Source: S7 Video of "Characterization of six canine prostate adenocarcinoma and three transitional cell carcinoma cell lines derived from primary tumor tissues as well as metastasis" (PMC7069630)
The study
The authors profile nine cell lines from dogs with prostate or bladder cancer, comparing marker staining with the original tumours where tissue was available, and measuring growth, drug sensitivity and COX-2 activity.

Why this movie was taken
It is one of nine movies, one per cell line, recording cell shape and growth behaviour in ordinary culture. This one shows TCC0840, a line established from a fine needle aspirate of a dog's prostate tumour, diagnosed by cytology as carcinoma, most likely transitional cell carcinoma. No drug treatment is described for these movies. Cells were seeded at 7,500 per well in a 96-well plate and filmed at one position on an inverted live-cell microscope (100x magnification) with heating, humidity and CO2 control. The image is a single greyscale panel, apparently transmitted light; no fluorescent marker is described. One picture was taken every 15 min; the caption says 72 h, and the printed clock runs from 0 to about 69 h 15 min. Scale bar 100 µm.

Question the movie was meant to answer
What do these cells look like, and how do they attach, arrange themselves and grow over about three days in culture?

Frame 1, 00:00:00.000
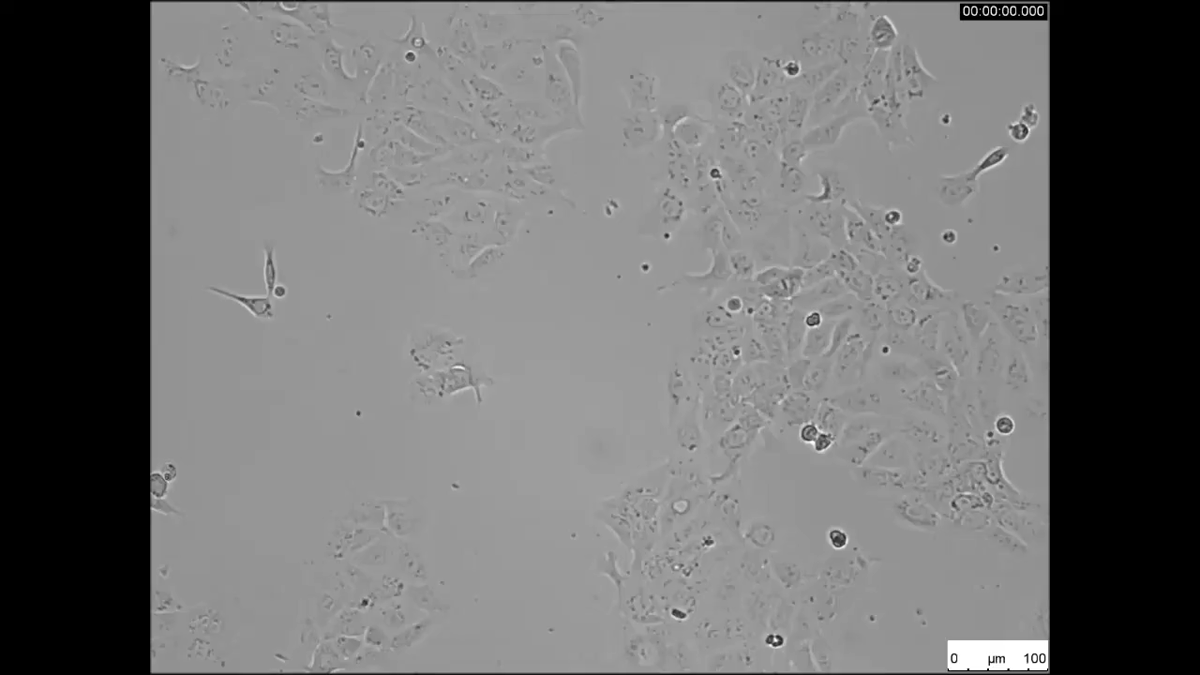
These canine carcinoma cells, probably of urothelial origin, have already attached and sorted themselves into flat epithelial islands, so clock zero is clearly well after seeding. Most are broad, polygonal to elongated cells with a pale oval nucleus, surrounded by dark granules that are probably vesicles, lysosomes or lipid droplets. They spread so thinly that they bend little light, and many borders inside the islands are hard to trace. Bare substrate still takes up roughly half the field.

Cells of this type normally grip the substrate through integrin adhesions, hold neighbours through cadherin junctions, and push actin-driven protrusions into free space. Here neighbours lie edge to edge within the islands, while some cells at the margins extend pointed processes into bare substrate. A few cells sit outside the sheets, including a spindle-shaped pair, so cohesion is not absolute.

At least one thickened cell inside the largest island carries a dark bar across its middle, as chromosomes lined up at metaphase would look, so the culture is probably already dividing. Other compact, round, high-contrast cells lie on or beside the islands. They could be rounding for mitosis, dying, or never firmly attached; one frame cannot separate these, though the smallest dark bodies are more likely debris or apoptotic remnants.

With no drug described, the movie asks how this line behaves when left alone. Large cell-free gaps leave room to see whether division, spreading and migration can join the islands into a continuous sheet.

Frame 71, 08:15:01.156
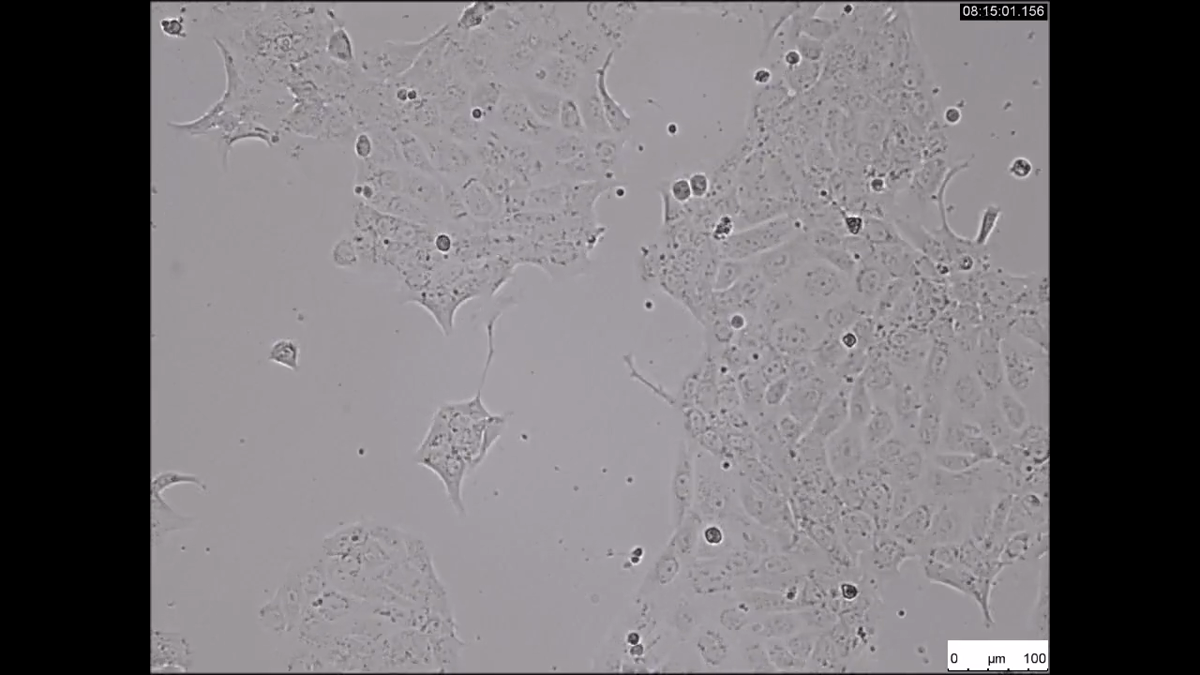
The tumour cells are dividing briskly while their islands spread as cohesive groups, and bare substrate has fallen from about 54% to 41% of the field. At least a dozen cells round up, show a dark bar across the middle like a metaphase plate, and become two equal cells. One rounded at about 00:45, showed its bar by 1:15, was two cells at 2:00 and had flattened by 2:30. Three more divided in the lower island between about 5:45 and 7:00. The two round cells now touching at a margin were one round cell 15 minutes ago. Rounding to splitting usually takes about an hour or less, as in ordinary mitosis, and daughters flatten back beside their neighbours, so division adds cells to the sheet directly.

Contacts are made and lost. The largest sheet has filled much of the bare area along its lower outer edge, leaving a scalloped margin, as expected when actomyosin tension pulls between adhesion sites. Cells bridged the gap between the two upper islands from about 3 h, thinned out by about 6–7 h and had let go by 8 h.

The small isolated cluster contracted, spread, pulled in again, and now sends a long thin process toward the upper island, probably probing while its cells stay joined. The spindle-shaped pair separated, so some cells do break contact.

Death also occurs: a flat cell burst into blebs at about 4:30 and by 6:00 had collapsed into a compact dark body, as in apoptosis, though no death marker was used.

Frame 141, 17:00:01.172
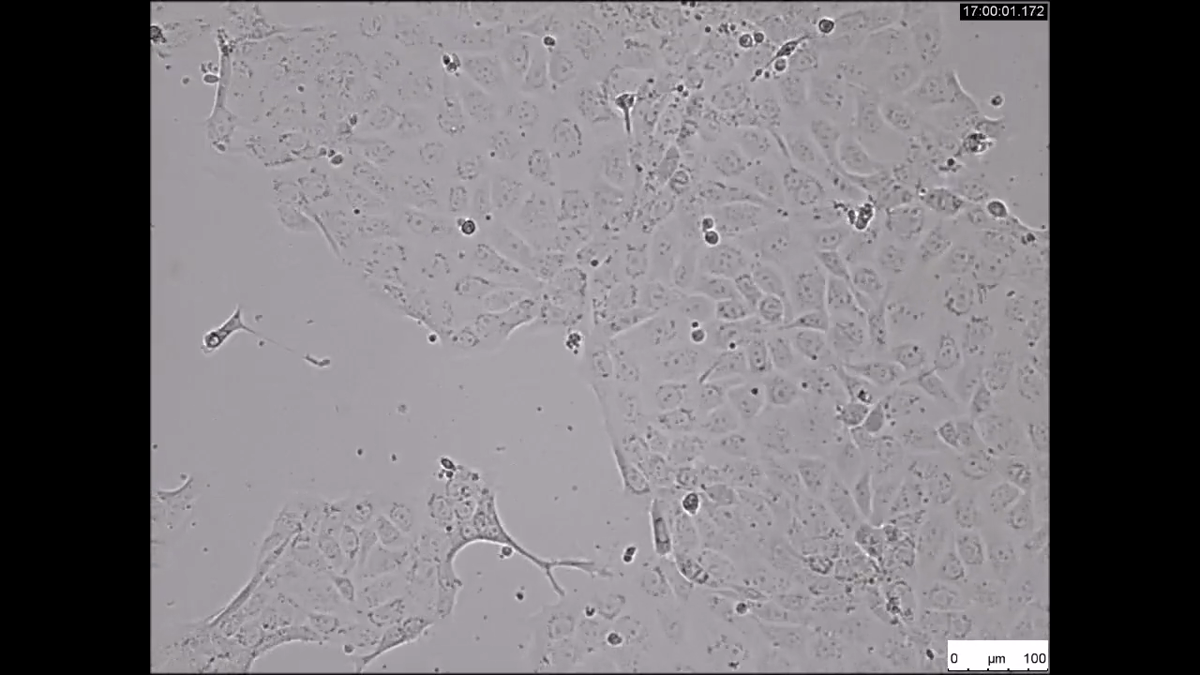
The two upper islands have fused, and this time the junction holds. Their facing margins first met at about 11:30 and touched again higher up by about 12:45; the pocket between the two contacts filled by about 13:30, and flat cells now span the old gap. Spreading margins probably met, stopped advancing and built cadherin contacts, though no junction protein is visible. Bare substrate has fallen to about 23% of the field.

Division keeps feeding the sheet. At least eight more cells pass from a metaphase-like bar to two cells, for example two neighbours splitting together at about 9:15 and others at about 11:00, 13:00, 14:00 and 16:30. Most are inside the sheet rather than at its edge, so the smaller, clearer-edged cells now crowding the interior reflect division, probably with some compaction. The pair of round cells at the margin had flattened by 08:45, as daughters do.

The small cluster lost its reach toward the upper island, elongated, moved the other way and joined the lower island. It now extends a branched process toward the large sheet. The lone cell stayed solitary and rounded twice, at about 11:30–12:00 and 13:45–14:15. At 12:00 it looked two-lobed, yet at 12:15 it was again one spindle, so it may have begun a cleavage that failed.

A dark, lobed body in the sheet broke into smaller dark bodies that never respread, which favours death. Another cell stayed round throughout, too long for ordinary mitosis.

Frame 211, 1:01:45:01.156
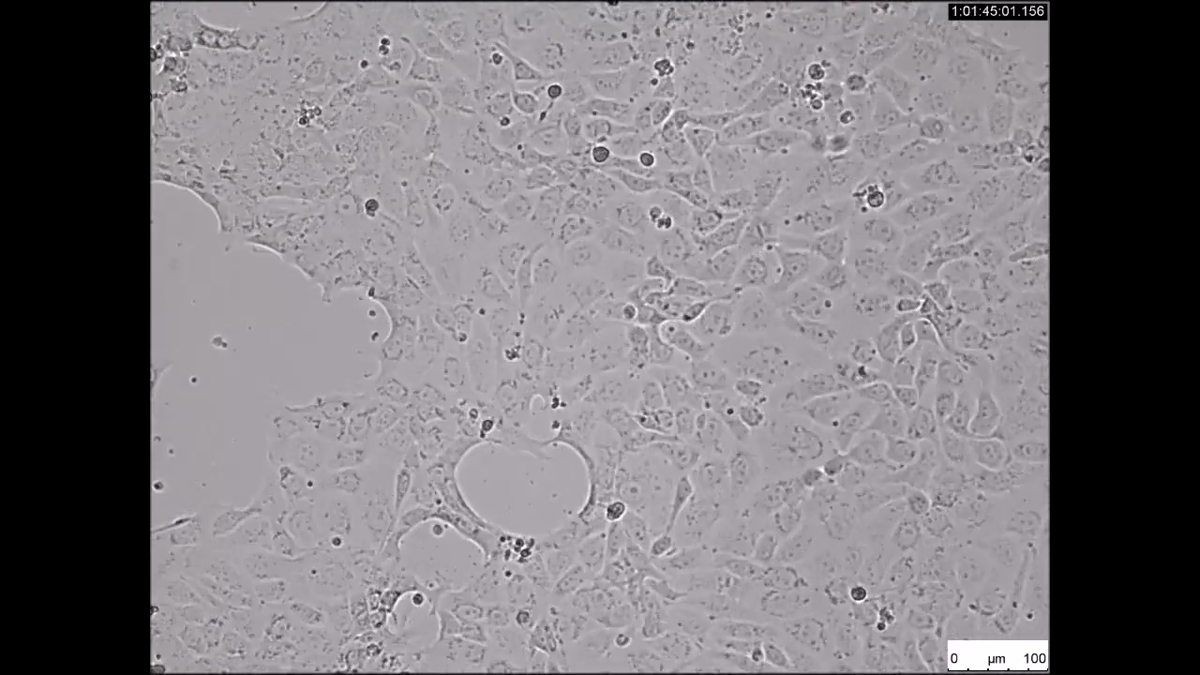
The islands have merged into one nearly continuous sheet, turning the open gap between them into enclosed holes. The lower island's branched process reached the large sheet by about 18:30 and thickened into a multicellular bridge. The opposite side sealed between about 20:30 and 21:15, as the upper sheet and lower island met. Cells along the hole rims divide where they stand: bars seen in rim cells at about 17:30, 18:45, 20:45 and 24:15 were followed 15 minutes later by two cells that stayed in the margin. With those deeper in the sheet, at least nine cells divided, so new cells as well as crawling supply the closure. Bare substrate is down to about 9% of the field.

The main hole shrank from roughly 24,000 µm² at 21:45 to about 6,000 µm² by 25:15, then widened from about 90 to 125 µm across by 25:45 and took on a smooth, sharp, rounded rim. The margin therefore gave ground just as it rounded, which suggests that tension in the surrounding sheet pulled it open as thin edges let go. A contractile rim may also be forming, perhaps an actomyosin cable, but this rounding is not closure. Smaller openings below the bridge remain.

The sheet also filled the space near its upper outer edge, while the lone spindle cell wandered out of view without joining.

Several round bodies, including one with a tail, persisted for more than eight hours over the sheet without respreading, which favours dead or detaching cells. Inside the sheet, knots of small, sharp-edged cells come and go, so neighbours keep rearranging.

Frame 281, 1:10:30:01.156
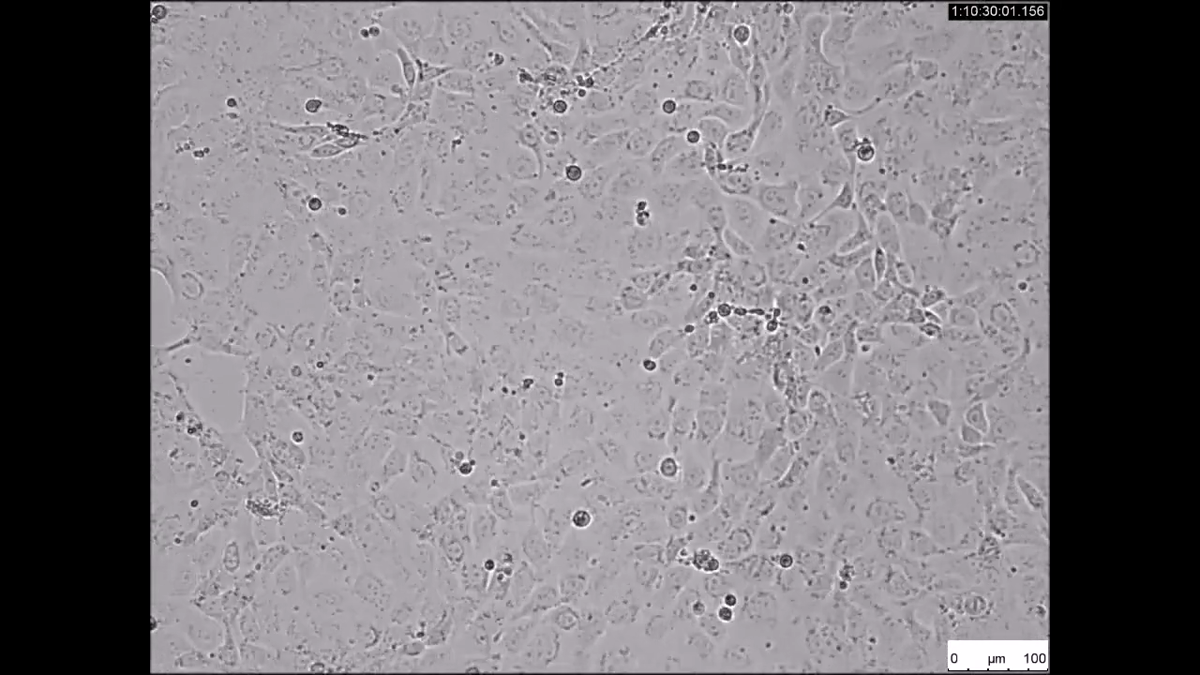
The cells have completed the sheet almost everywhere. The main enclosed hole hardly shrank until about 1:03:15, then collapsed and closed by about 1:05:00, after the smaller openings beneath it had sealed by about 1:03:15. As it shrank, it lost its round outline: one side kept a smooth, sharp rim while the other flattened into thin cells. This uneven closure weakens a purse-string-only explanation and points to lamellipodial crawling as well; in other epithelia the two mechanisms work together, in a balance set by gap geometry [PMC4510701]. The large outer gap also filled steadily from its margins, leaving a small pocket now spanned by a thin cellular process, so bare substrate is only about 1% of the field.

Division continues inside the closing sheet: one cell with a metaphase-like bar from about 1:04:15 was two dark daughters by 1:05:00, and another split at about 1:08:30. With less free space, cells in the opposite interior are narrow and sharp-edged, while those near the filled gap remain broad and thin.

By about 1:04:00, dark beads appeared along a line of crowded cells that had been intact about an hour earlier, and fragments and granular material have persisted there since. Local death is likely; in other epithelia, crowding triggers live cells to extrude and then die [PMC12571905], but no single extrusion is clear here. Several round bodies again persist throughout without respreading, supporting the dead or detaching reading.

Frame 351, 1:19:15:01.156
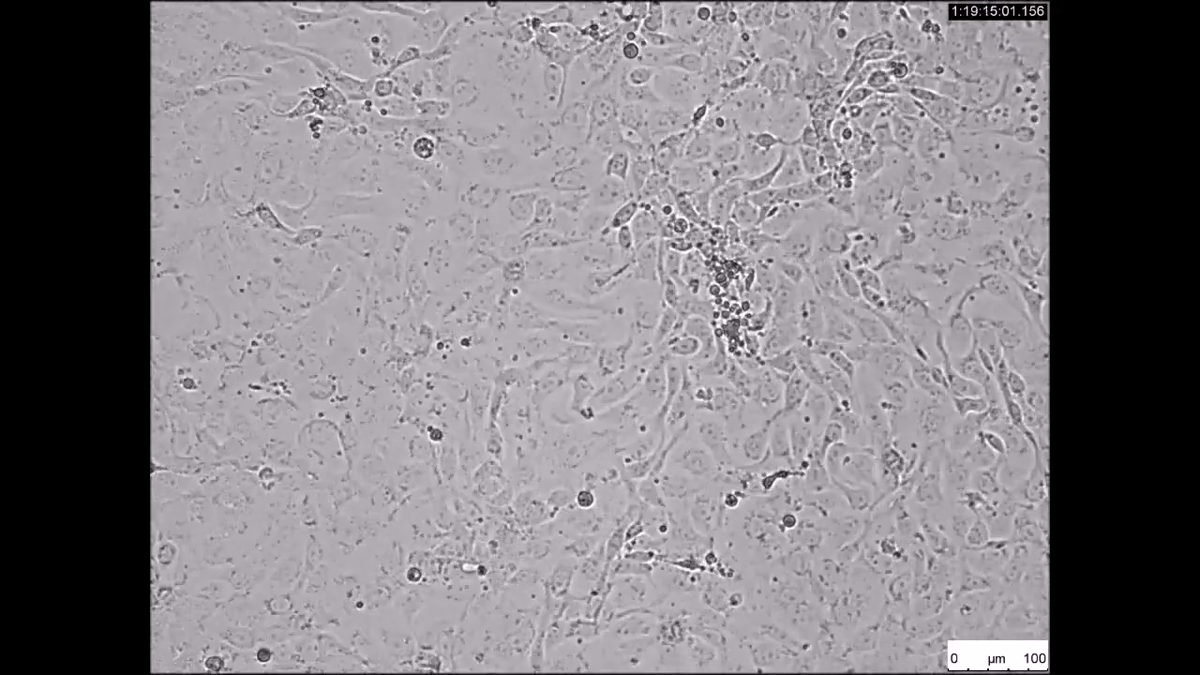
With the sheet closed, the cells are now mainly rearranging and shedding material rather than expanding: the last outer pocket filled by about 1:12:00, yet density stays uneven. The beads along the crowded line gathered into a compact clump by about 1:12:00. A second clump formed beside it by about 1:16:15, and the two now make one column of many round bodies. That is more material than the original beads, so fresh death or extrusion probably adds to it, while movement of the sheet sweeps loose bodies together.

Division has not stopped at confluence. At least three cells with a metaphase-like bar became two, at about 1:11:30, 1:12:30 and 1:13:15–1:13:30. The second held its bar for about an hour, and its daughters were round before they flattened. The sheet is therefore gaining and losing cells at the same time.

Living cells around the column became narrow, sharp-edged and elongated, while those across the opposite half remain broad and thin. Crowding could drive the shedding, or contractile cells could be pulling neighbours and debris inward; this movie cannot separate these. Another clump near the upper crowded edge peaked at about 1:14:45–1:16:15, then loosened, leaving elongated cells, so such foci are not all lasting.

Shrunken, dark, beaded cells also persist for hours elsewhere, suggesting that death is not confined to the clumps.

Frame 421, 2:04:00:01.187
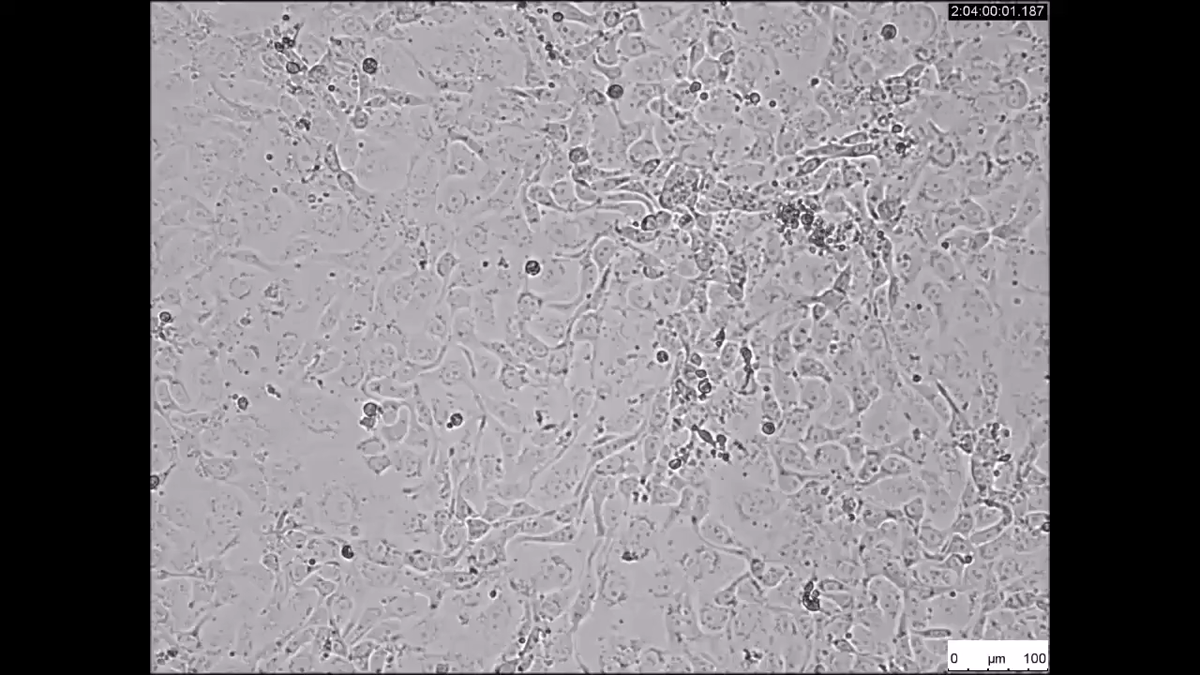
The closed sheet is still rearranging, with neighbouring regions moving at different rates. The column of round bodies stayed together while tilting and travelling roughly 115 µm toward the upper crowded edge. One round body in the lower middle went about 235 µm the same way, nearly 95 µm of it between 1:21:45 and 1:22:30, while another to its side barely moved, so a drifting stage cannot explain it all. Such a sudden run suggests a loose body being carried, so these bodies may overstate the movement of the cells beneath.

The sheet is probably under tension: sharp-rimmed gaps opened beside the column at about 1:20:45–1:22:00, one holding a dark, narrow cell, and had resealed by 1:23:30. Cells pulling on each other would do this and so strengthen the contractile reading, though loss of dying cells could also open holes.

Elongated cells now converge on a granular knot beside the column, present since about 2:01:00. Another group of dark bodies has collected below it, and one beaded dark cell persisted throughout, so death probably continues. Formerly broad, thin areas now contain more narrow, clearly edged cells, and division contributes: cells with a metaphase-like bar became two at about 1:23:15–1:23:30 in two places, and another at 2:03:45–2:04:00. The crowded sheet is still cycling, even as dark bodies build up on it.

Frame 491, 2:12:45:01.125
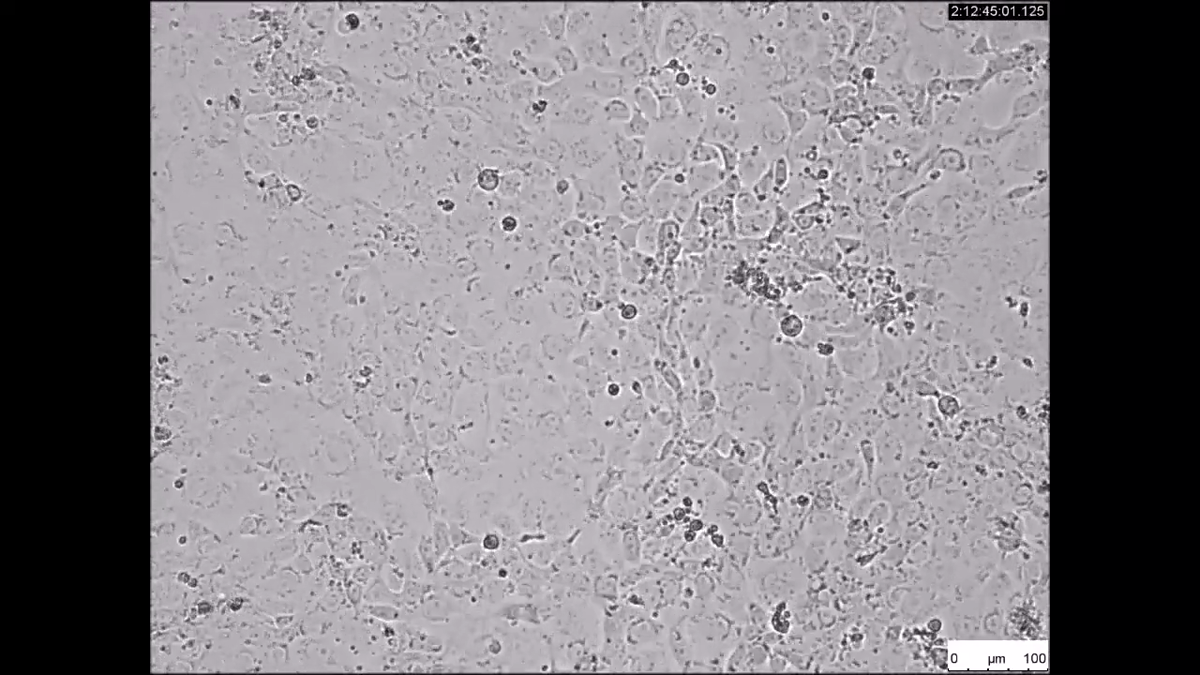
The sheet is rearranging again, with the earlier upward movement now reversed in places, and some cells that round up for division are taking far too long. The main clump has moved back roughly 75 µm from the upper edge, while the lower dark group and a nearby beaded cell travelled about 100–140 µm downward. A compact clump farther down moved far less, so stage drift alone cannot explain this. Flat cells now occupy the widened region between the groups.

The narrow cells that converged on the granular knot have lost that arrangement. This suggests local tension relaxed and the cells spread, although a focus change could also soften their borders. A second clump gathered beside the main one by about 2:06:45–2:08:15, then loosened, so such foci remain unstable.

Near the lower margin, a cell with a metaphase-like bar at about 2:04:15 stayed round for about four hours before splitting at 2:08:15. Its products looked unequal: one faded into the sheet while the other stayed round and dark longer. Earlier divisions here took an hour or less. In other cells, mitoses longer than about 150 minutes leave daughters that do not cycle again [PMC12550545]. Below the main clump, another large cell rounded by 2:08:30 and is still round four hours later. Two more large cells are round, by about 2:11:15 and 2:11:45. Delayed mitosis and detachment are both possible, and a failing spindle, spent medium or light exposure cannot be told apart here.

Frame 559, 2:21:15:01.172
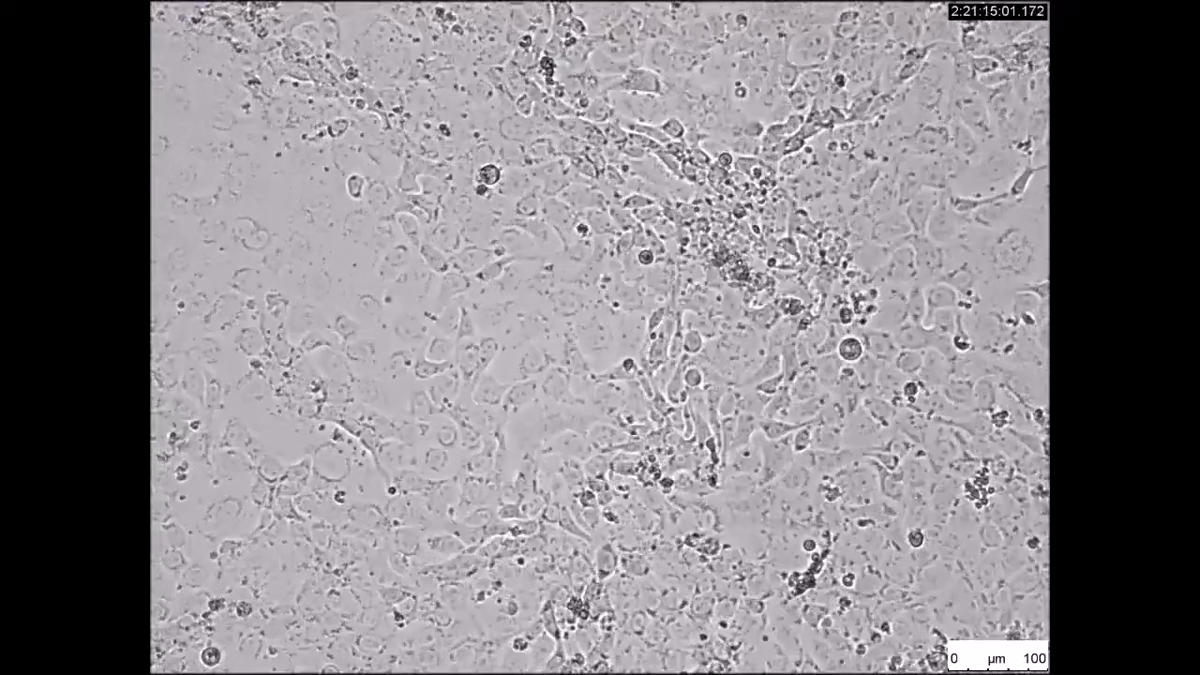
The cells are pulling into aligned cords again, so the relaxation inferred earlier was only temporary, and several large rounded cells die instead of dividing. From about 2:17:00 narrow cells gathered above the main clump, and by 2:21:15 two cords converge on it from the upper edge while slender cells line up below it. Sharp-rimmed clear areas appeared between the forming cords at 2:18:15–2:19:45, then flattened or filled. This fits neighbours pulling along shared contacts while thin cells respread, though force is not measured. The main clump barely moved, but loose bodies now spread around it, and a lower dark group drifted roughly 50 µm upward.

The large cell below the clump, round for about five hours, blebbed apart at about 2:13:30–2:13:45. A second, round for at least five hours, did the same at about 2:16:15, and a third near the clump by about 2:18:00. Another, round since 2:11:45, split at about 2:14:30, but its two products stayed round and shrank instead of flattening. This pattern fits arrest in mitosis followed by death, as is known from other cells [PMC12550545], although no chromosome or death marker proves it. Another large cell rounded by about 2:18:15 and is still round at the end.

Left untreated, this line divided often while space was open, then formed a cohesive sheet that stayed uneven, mobile and prone to shedding, in which clear, successful divisions became hard to find. Debris hides some cells, so the fall in division is a minimum-count impression, not a rate.

